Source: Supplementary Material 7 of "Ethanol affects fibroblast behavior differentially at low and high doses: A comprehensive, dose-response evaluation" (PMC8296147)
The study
The authors expose NIH 3T3 mouse embryonic fibroblasts to a wide range of ethanol concentrations, 0.005 to 10 % (v/v), and measure metabolic activity, oxidative stress, mitochondria, cytoskeleton, stiffness and real-time behaviour.

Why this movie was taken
It is one of four time-lapse movies (control, 0.01 %, 1 % and 3 % ethanol) made to follow living cells from shortly after ethanol is added. This one is the 3 % (v/v) treatment. Cells were seeded in a 24-well plate, ethanol was added, and one field was filmed in differential interference contrast (DIC) with a 10x objective (NA 0.45). There is no fluorescent marker or stain; grey levels show only optical contrast. Single panel, one image every 15 min for 22 h; the printed clock runs from 0 h to 22 h. The exact delay between ethanol addition and the 0 h frame is not stated. Scale bar 100 µm.

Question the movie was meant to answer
How do the shape and behaviour of individual fibroblasts change, if at all, over 22 h in 3 % ethanol, and do all cells behave alike?

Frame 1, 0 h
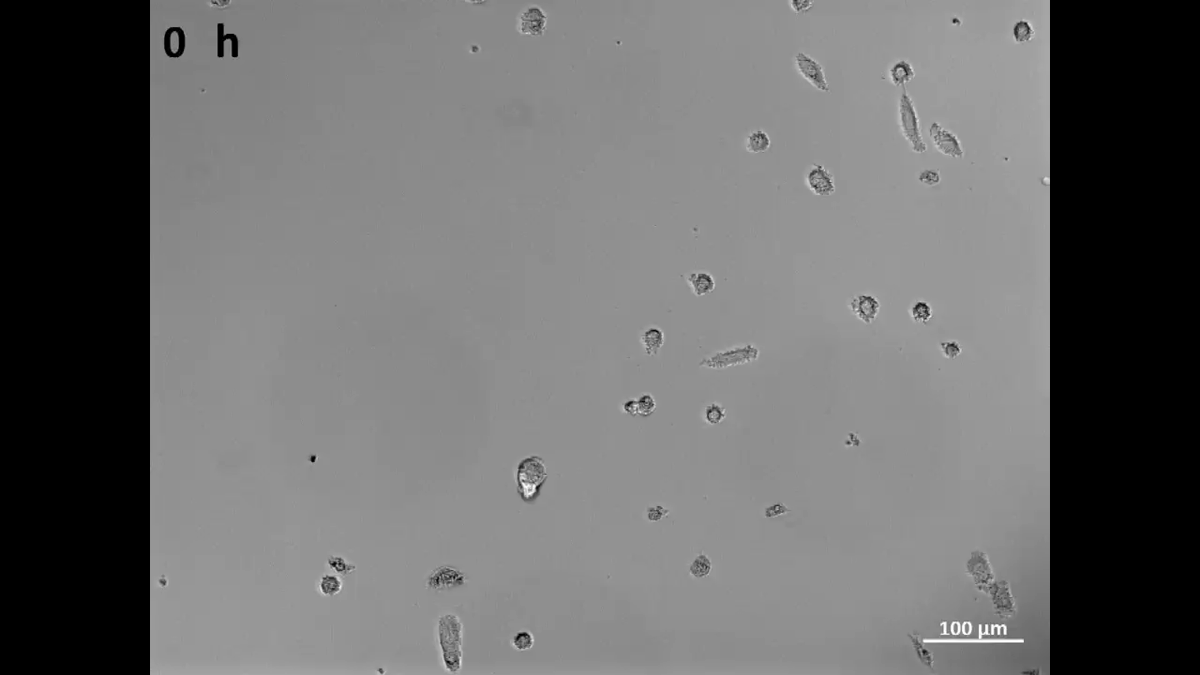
These are NIH 3T3 mouse fibroblasts, sparse enough that most must act alone. A healthy fibroblast grips the surface through integrin adhesions, pushes out thin lamellipodia by actin polymerisation, and pulls itself forward with actomyosin, so it constantly changes shape, crawls and eventually divides. All of this needs ATP and an intact, well-anchored plasma membrane. Ethanol at 3 % (about 0.5 M) is known from other work to partition into membranes and disorder them, and to stress mitochondria and the cytoskeleton. The movie asks whether single cells keep spreading and moving, round up, or die, and whether they do so together.

The population is already mixed at 0 h. A minority of cells are elongated, up to roughly 60 µm, so they had adhered and polarised. Many others are compact, about 20–30 µm across, with rough, knobbly margins and granular bodies, and broad, smooth lamellipodia are scarce. The rough edges could be blebs, ruffles or retraction remnants. Compact cells may be recently seeded and not yet spread, or already retracting in ethanol; one frame cannot separate these. One larger cell stands out, with a smoother outline and a bright, refractile bulge at one end, probably a thick, raised part of the cell. Whether any cell is alive must be judged from movement.

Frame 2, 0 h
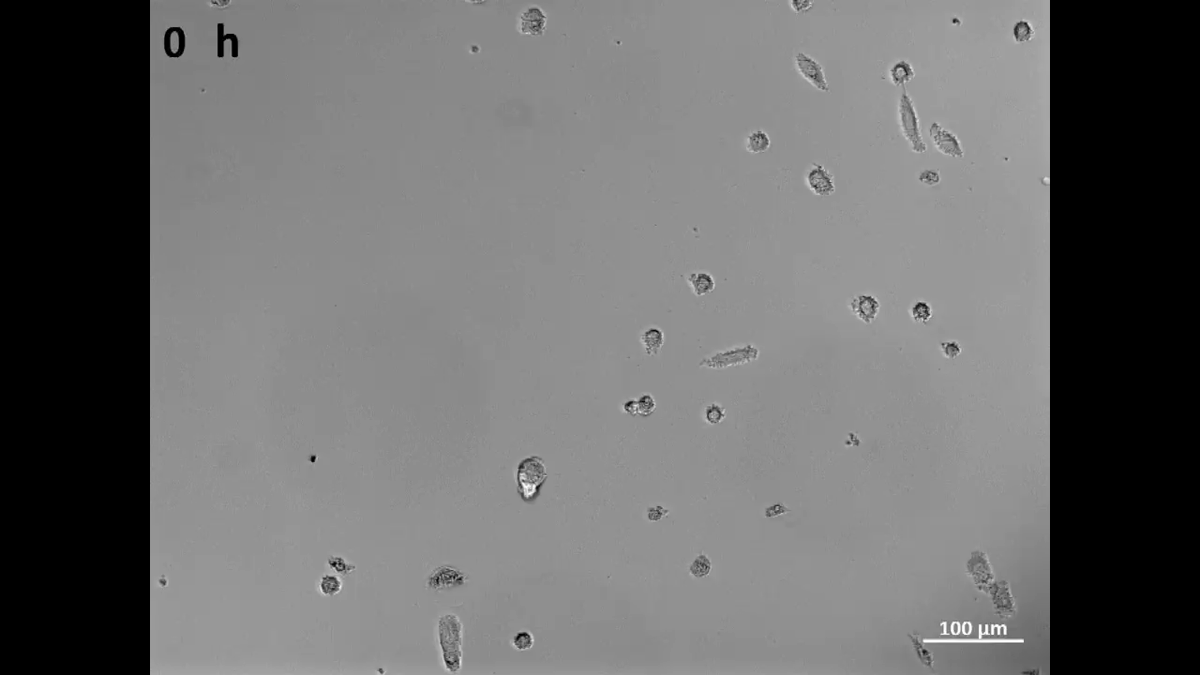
No fibroblast response can be read here, because this is the same exposure shown before. Every cell keeps its exact outline: the tapered ends of the elongated cells, the knobbly margins of the compact ones and the refractile bulge of the large cell. The match therefore says nothing about stalled edges, slow blebs, paralysis or death.

The biological question stays open. Compact cells could still be attaching and spreading, or already withdrawing in ethanol, and their rough margins could be active blebs, ruffles or fixed retraction remnants. Healthy fibroblasts usually remodel such edges within minutes, so a real 15 min step should begin to separate moving edges from fixed ones.

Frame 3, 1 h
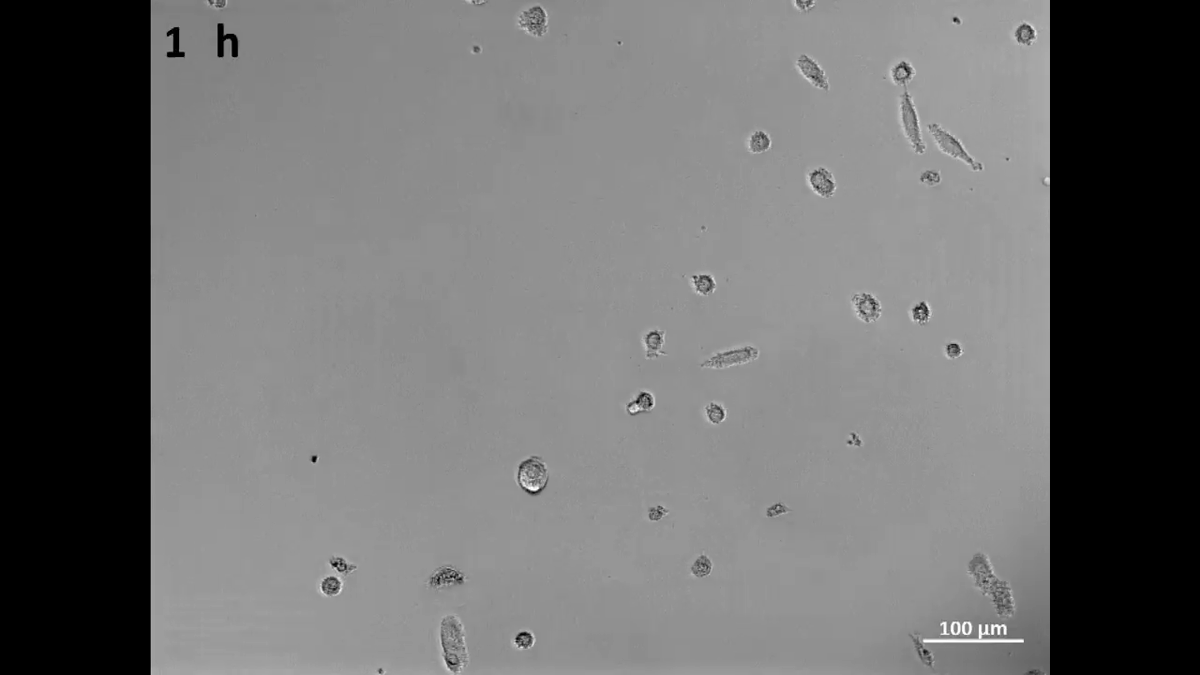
At least some fibroblasts are alive and mechanically active in the first fresh image, one 15 min step on, but they respond individually. In the group with the elongated cells, one spindle lengthens from about 45 to 70 µm by pushing out a tapered process. Its rear end barely moves, so this is extension rather than crawling, and it probably needs actin polymerisation, new adhesions and ATP.

The large cell takes back its refractile bulge and becomes almost round. The bulge was therefore transient, probably a large bleb in which membrane lifted off the cortex and was then pulled back as actin and myosin reassembled beneath it. One cell of the touching pair now looks bright and refractile, which could be similar blebbing or loosening. A small compact cell loses its projections and rounds.

Most others, including the other long cells, hold their position and overall shape over these 15 min. Their edges may be slow, but such stillness alone does not show death.

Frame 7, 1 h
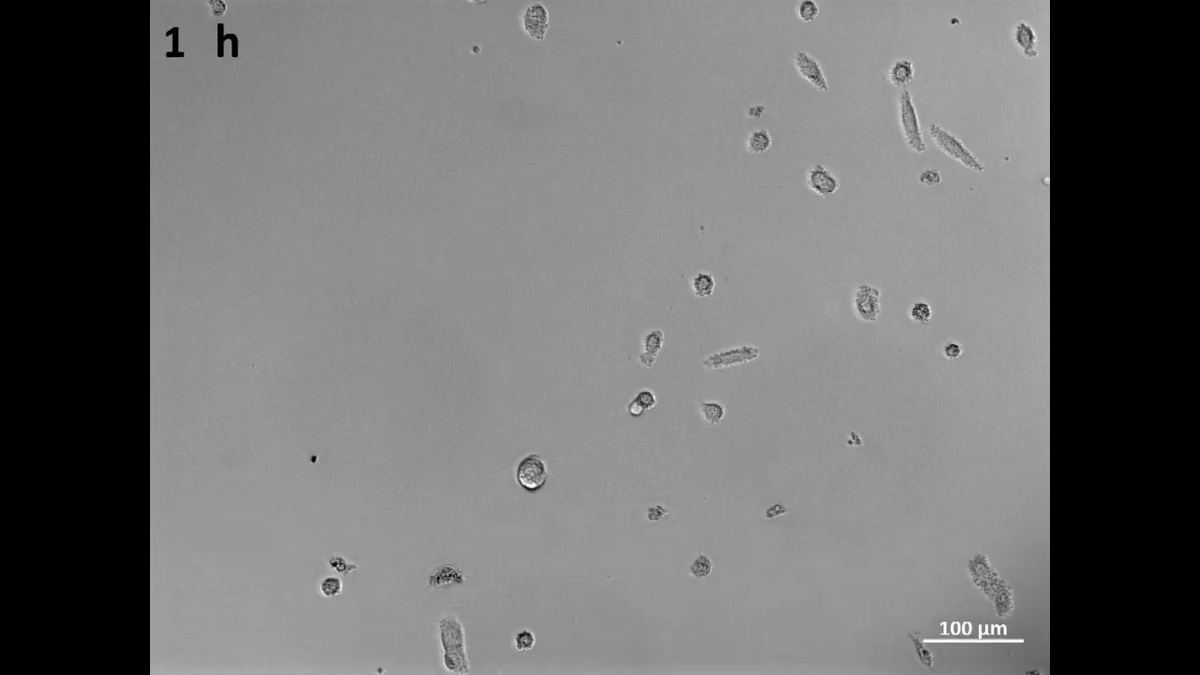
Several compact fibroblasts are now polarising, so they still have working contractile and protrusive machinery in 3 % ethanol. Within half an hour, the round cell at the upper right margin stretches from about 25 to 35 µm and grows a tail, while two others, one beside the central spindle and one farther right, become oval. A third, just below the central spindle, begins to push out a point. None travels far. This favours the reading that some compact cells had not finished spreading. Actin assembly with new adhesion at opposite ends is the likely basis.

The cell that lengthened earlier keeps its span but loses its thin, tapered tip and becomes more even in width, and the central spindle draws in its narrow end. In the touching pair, the refractile body shifts around its darker partner, perhaps a mobile bleb or a loosely attached cell.

The large cell stays round, and many small granular bodies remain inert. A small granular body newly appears above a compact cell; it probably drifted in or settled, since no cell is seen dividing there.

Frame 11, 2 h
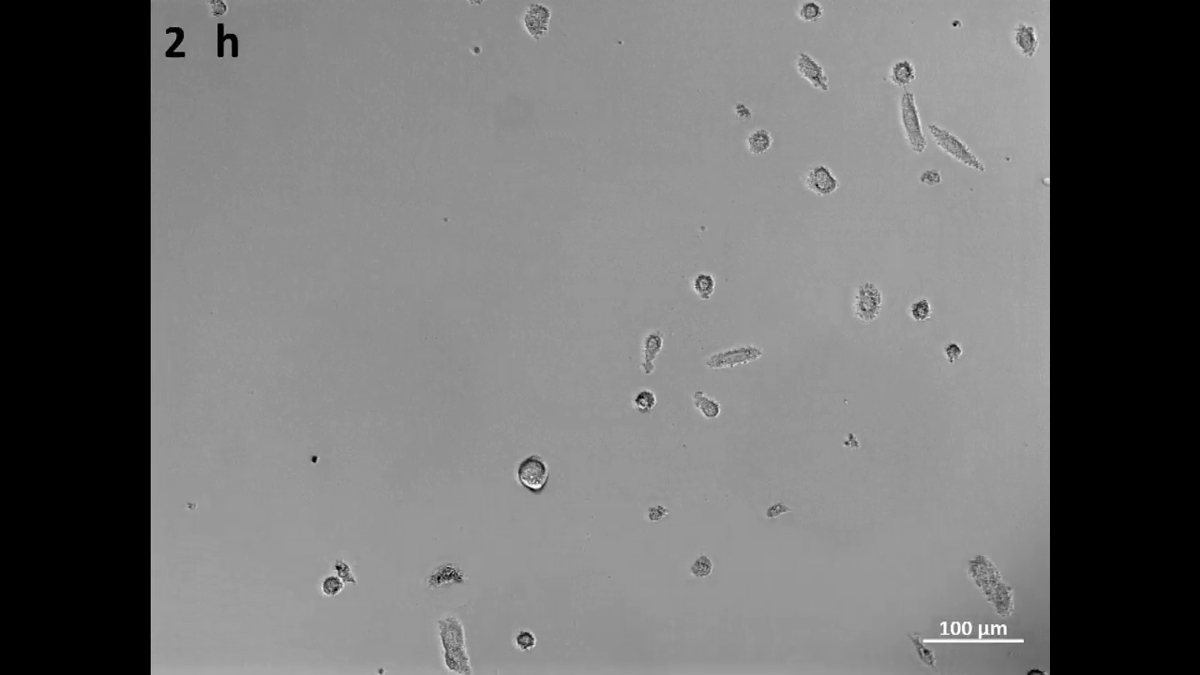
The fibroblasts still remodel their edges, but protrusions come and go without producing travel. The cell beside the central spindle stretches from about 22 to 33 µm by extending a blunt process, and the oval cell to its left draws out its tail further. Meanwhile the cell at the upper right margin takes back its tail and widens, so its earlier polarisation did not last. Contractility evidently works; one possibility is that new adhesions mature too poorly in ethanol to hold the protrusions, though brief probing is also normal during spreading.

The refractile body of the touching pair is no longer beside its partner, which now carries a bright spot. A reabsorbed bleb fits, but so does a loose cell sliding on top. The large cell stays round, with only a small bulge at its lower rim.

The granular body that appeared earlier has shifted about 13 µm, supporting a loosely attached fragment. The long cells hardly change, and no cell is seen dividing or lysing.

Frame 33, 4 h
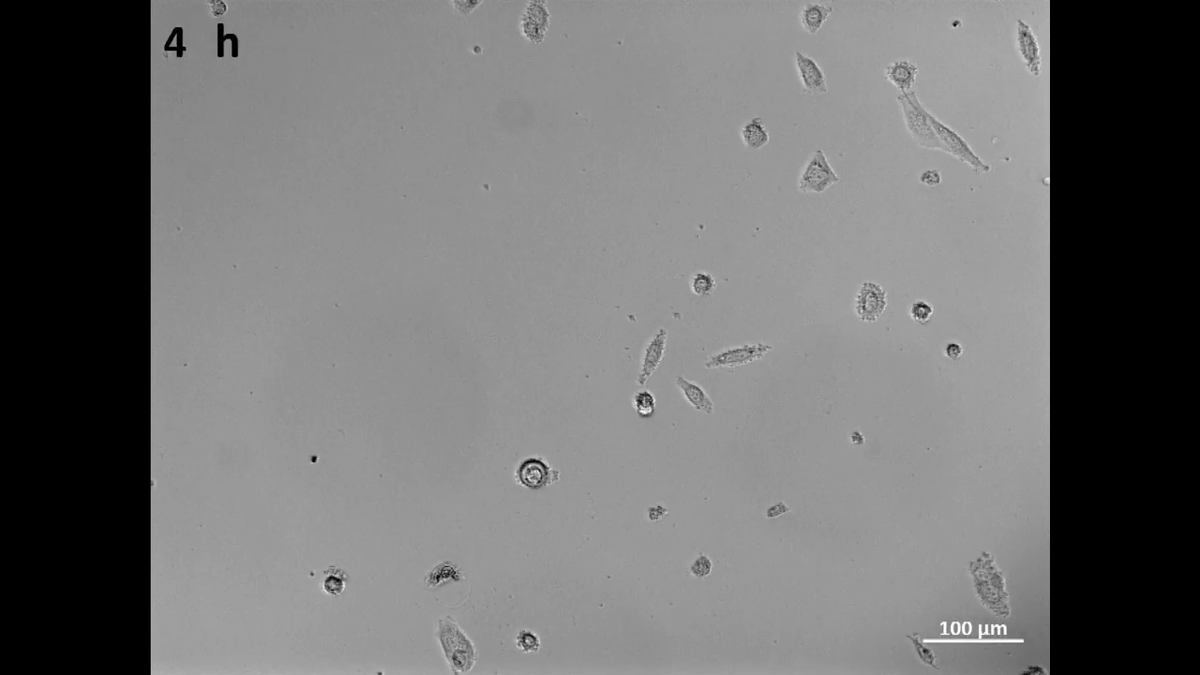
A subset of fibroblasts is now spreading properly, so 3 % ethanol has not yet blocked adhesion or protrusion in them. The two neighbouring long cells flatten and meet around 3 h, forming a thin, smooth-edged unit about 120 µm long; overlap or contact is likelier than fusion. A rounded cell below them becomes triangular, and the cell at the upper right margin lengthens to about 55 µm. The cells flanking the central spindle stretch into tapered forms. Actin polymerisation with maturing adhesions probably drives this slow flattening, which weakens my suggestion that adhesions could not hold.

Other cells diverge. The large cell stays round and shows concentric rings, perhaps from swelling or a vacuole. Below the central group, a compact cell's refractile bulge shrinks and returns, favouring a bleb. At lower left, a granular body swings around its round partner and frays, as a tethered dying fragment might. Another touches a compact cell and can no longer be told apart from it, so attachment or engulfment is possible. Many small granular bodies remain inert.

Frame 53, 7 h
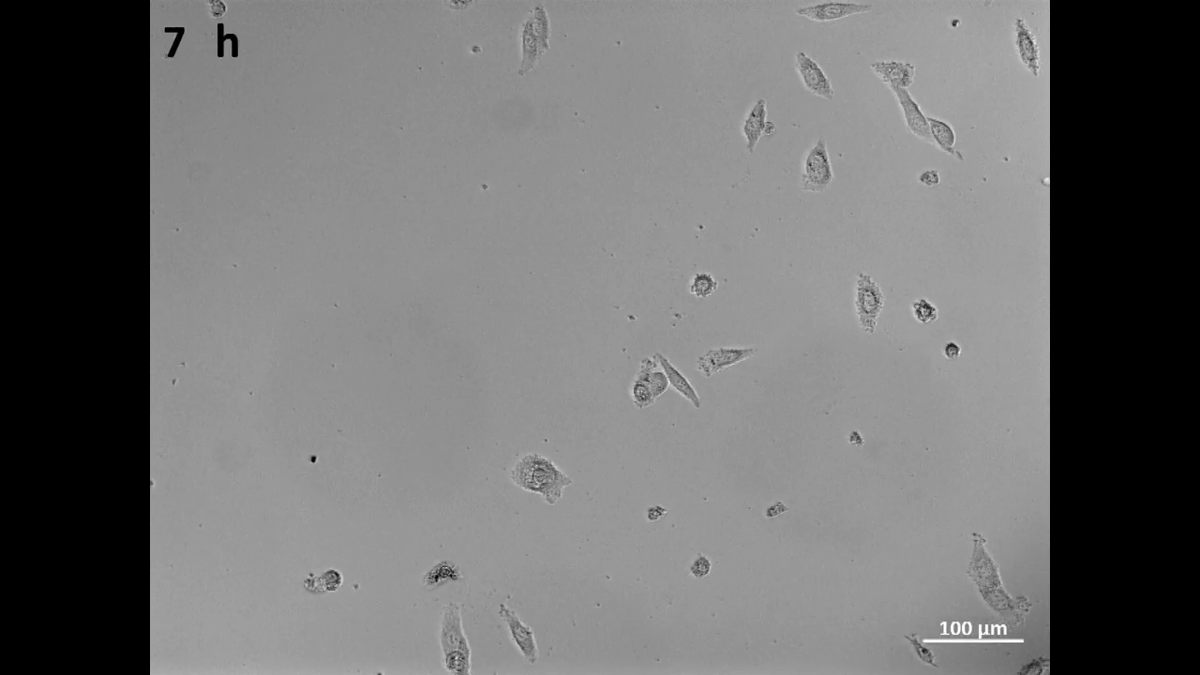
More fibroblasts now complete the slow spreading that had stalled, so adhesion and actin-driven protrusion still work in many cells at 3 % ethanol. The large cell pushes out a lobe on one side, then flattens from about 35 to 60 µm wide as its rings fade. That corrects my swelling or vacuole idea: the rings more likely came from its thick, rounded shape. Compact cells at the upper and lower edges of the field become spindles roughly 60–75 µm long.

Cells also move and touch. The tapered cell to the left of the central spindle shortens and slides down onto the bleb-bearing compact cell beneath it, which flattens too. In the upper-right pair, one partner retracts into a teardrop while the cell above it flattens, so they were touching, not fused.

In the study's untreated control, many cells are smooth-edged and elongated within about 2 h, so this lag goes with the treated field. Slow attachment after seeding, adaptation or ethanol evaporation could still contribute. At lower left the granular body keeps circling its round partner, suggesting a tether, while several small granular bodies remain inert, perhaps dead.

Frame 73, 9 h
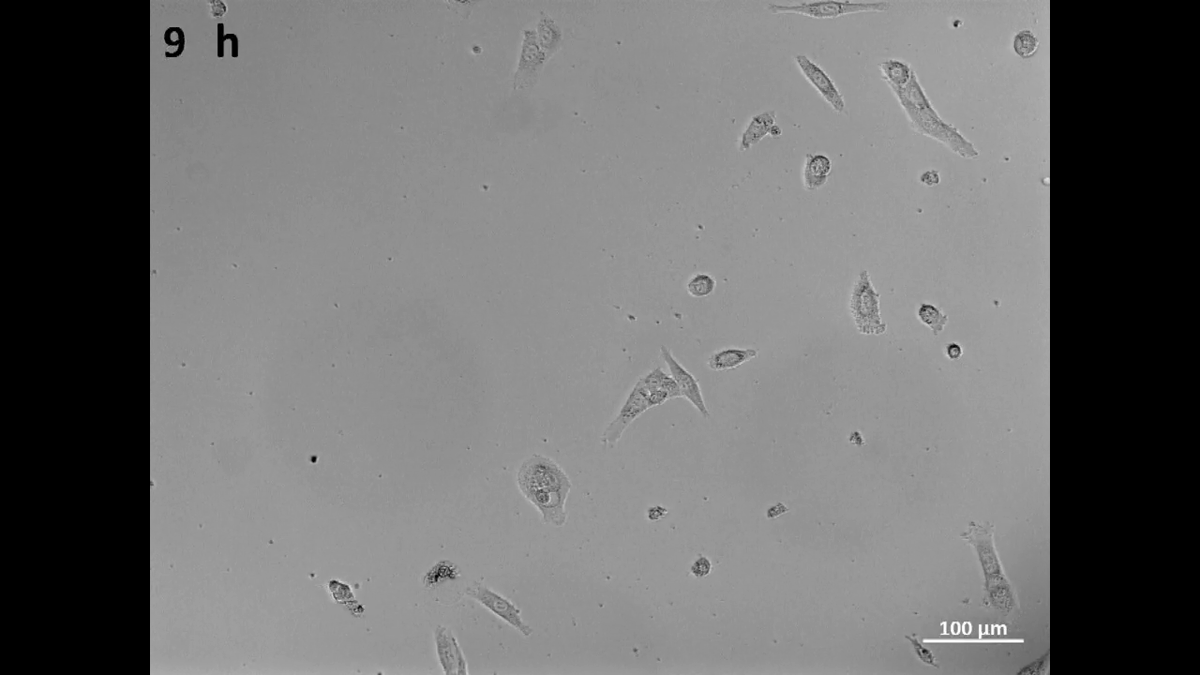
The responsive fibroblasts have moved beyond spreading: one divides, some build long processes, and at least one truly crawls. In the central cluster, a cell wedged between its neighbours, probably the one that had slid down there, becomes a smooth sphere about 20 µm wide by 7 h. Near 8 h it turns into two blebbing bodies within one 15 min step, and these flatten as separate nucleated cells, so mitosis, cytokinesis and re-adhesion can all be completed here. The flattened cell beside them extends a broad process to about 90 µm.

The spindle at the upper edge stretches from about 75 to 115 µm. Near the lower edge, a spindle turns and shifts about 30 µm toward the dark granular body, so protrusion, adhesion and rear release are coordinated there. My earlier view that protrusions produce no travel no longer holds for every cell.

The teardrop cell of the upper-right group respreads into a ribbon while the cell above it rounds. The cell at the upper right margin rounds up late and quickly, which could mean mitotic entry or loss of adhesion; a later split or detachment would decide.

The large cell gains a sharp round inclusion, perhaps a vacuole or engulfed debris. Several small granular bodies stay inert, increasingly consistent with death.

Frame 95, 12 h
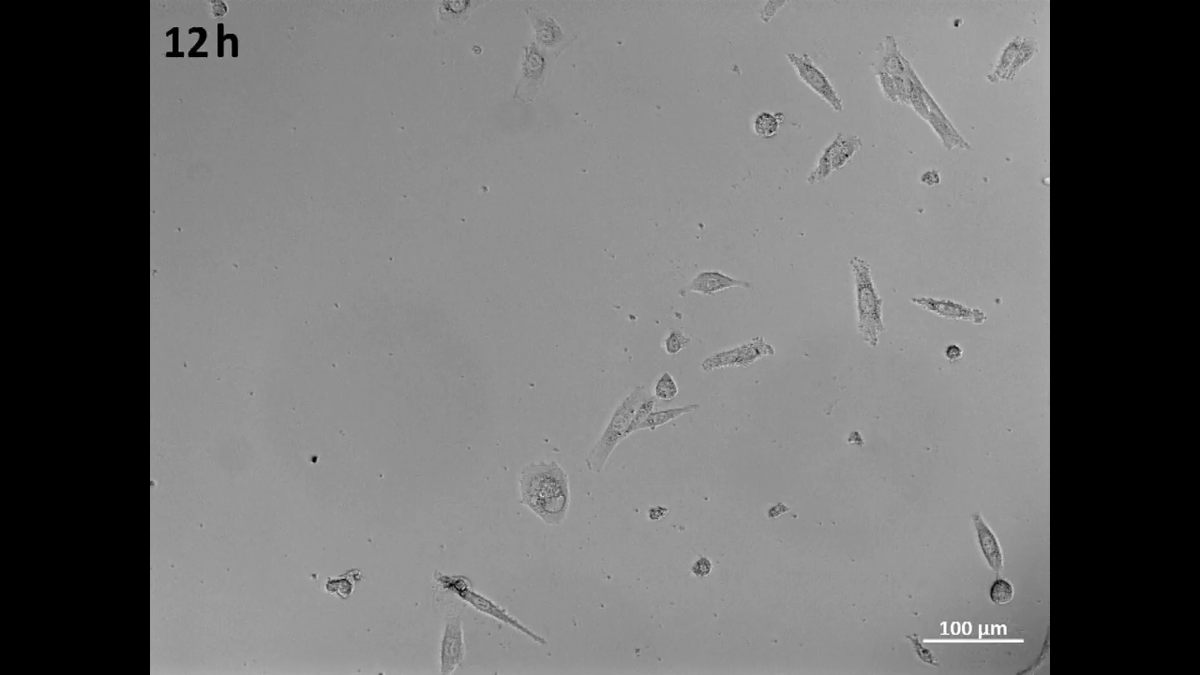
A wave of division now passes through the spread fibroblasts in 3 % ethanol. The cell that rounded at the upper right margin becomes a doublet within the first 15 min, and by 12 h its halves have flattened side by side, which settles my earlier question in favour of mitosis. In the ribbon group, the rounded cell splits into two small spheres near 10 h, and these have flattened by about 11 h. The central spindle also rounds near 9.5 h, splits by 10 h and re-spreads as two daughters joined end to end over about 60 µm. Each shows a working spindle, cytokinesis and re-adhesion. An oval cell nearby parts into a round and a flat body that rejoin, a possible division.

At lower right, one of two cells in tandem rounds late on and carries a dark band across its middle, probably aligned chromosomes. Two long-compact cells, at upper centre and at right, finally become spindles. The central cluster loosens: a small cell crawls away and another rounds.

The crawling spindle reaches the dark granular body, which elongates along its tip, suggesting pulling or uptake. The large cell's sharp inclusion fades while a clear compartment enlarges, favouring vacuolation. Several granular bodies remain inert, so fates are diverging.

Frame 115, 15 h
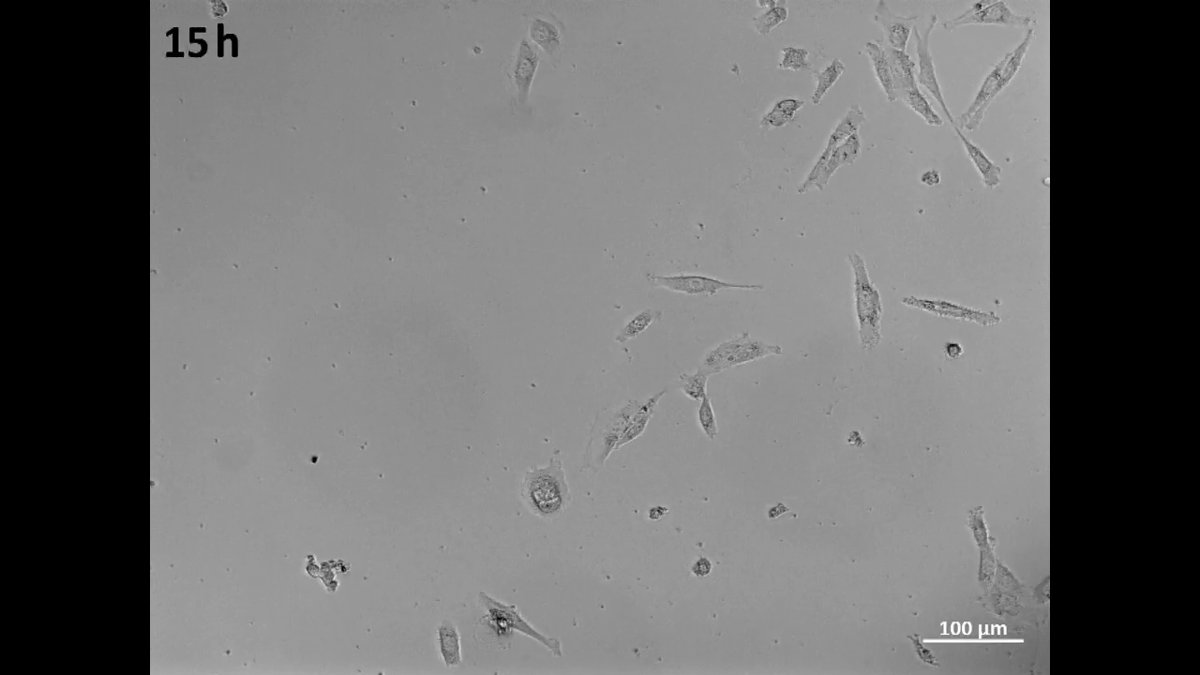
Division reaches its busiest stretch, so many fibroblasts are now cycling rather than merely surviving at 3 % ethanol. At lower right, the banded round cell splits near 12.5 h, then its tandem partner rounds and splits by about 13 h; roughly four flattened cells now lie where two were. In the central cluster, the rounded cell becomes two halves near 12 h, which re-spread beside a third cell. An upper-right spindle rounds just before 13 h, becomes a doublet one or two image steps later, and its daughters have separated at the end. The round cell carrying a granular body becomes two-lobed and re-spreads as an oval, a probable division.

The daughters of the original central spindle flatten until they overlap. The cell at upper centre that became a spindle by 12 h extends from about 70 to 115 µm, and the compact cell that left the cluster touches it, then crawls off. The upper-right clump opens into thin, stretched cells.

The lower spindle carries the dark granular body about 60 µm, which favours firm attachment or engulfment. The large cell draws in while its clear compartment gives way to several smaller bright ones. At lower left, the round partner blebs into lobes among debris, perhaps dying; other granular bodies stay inert.

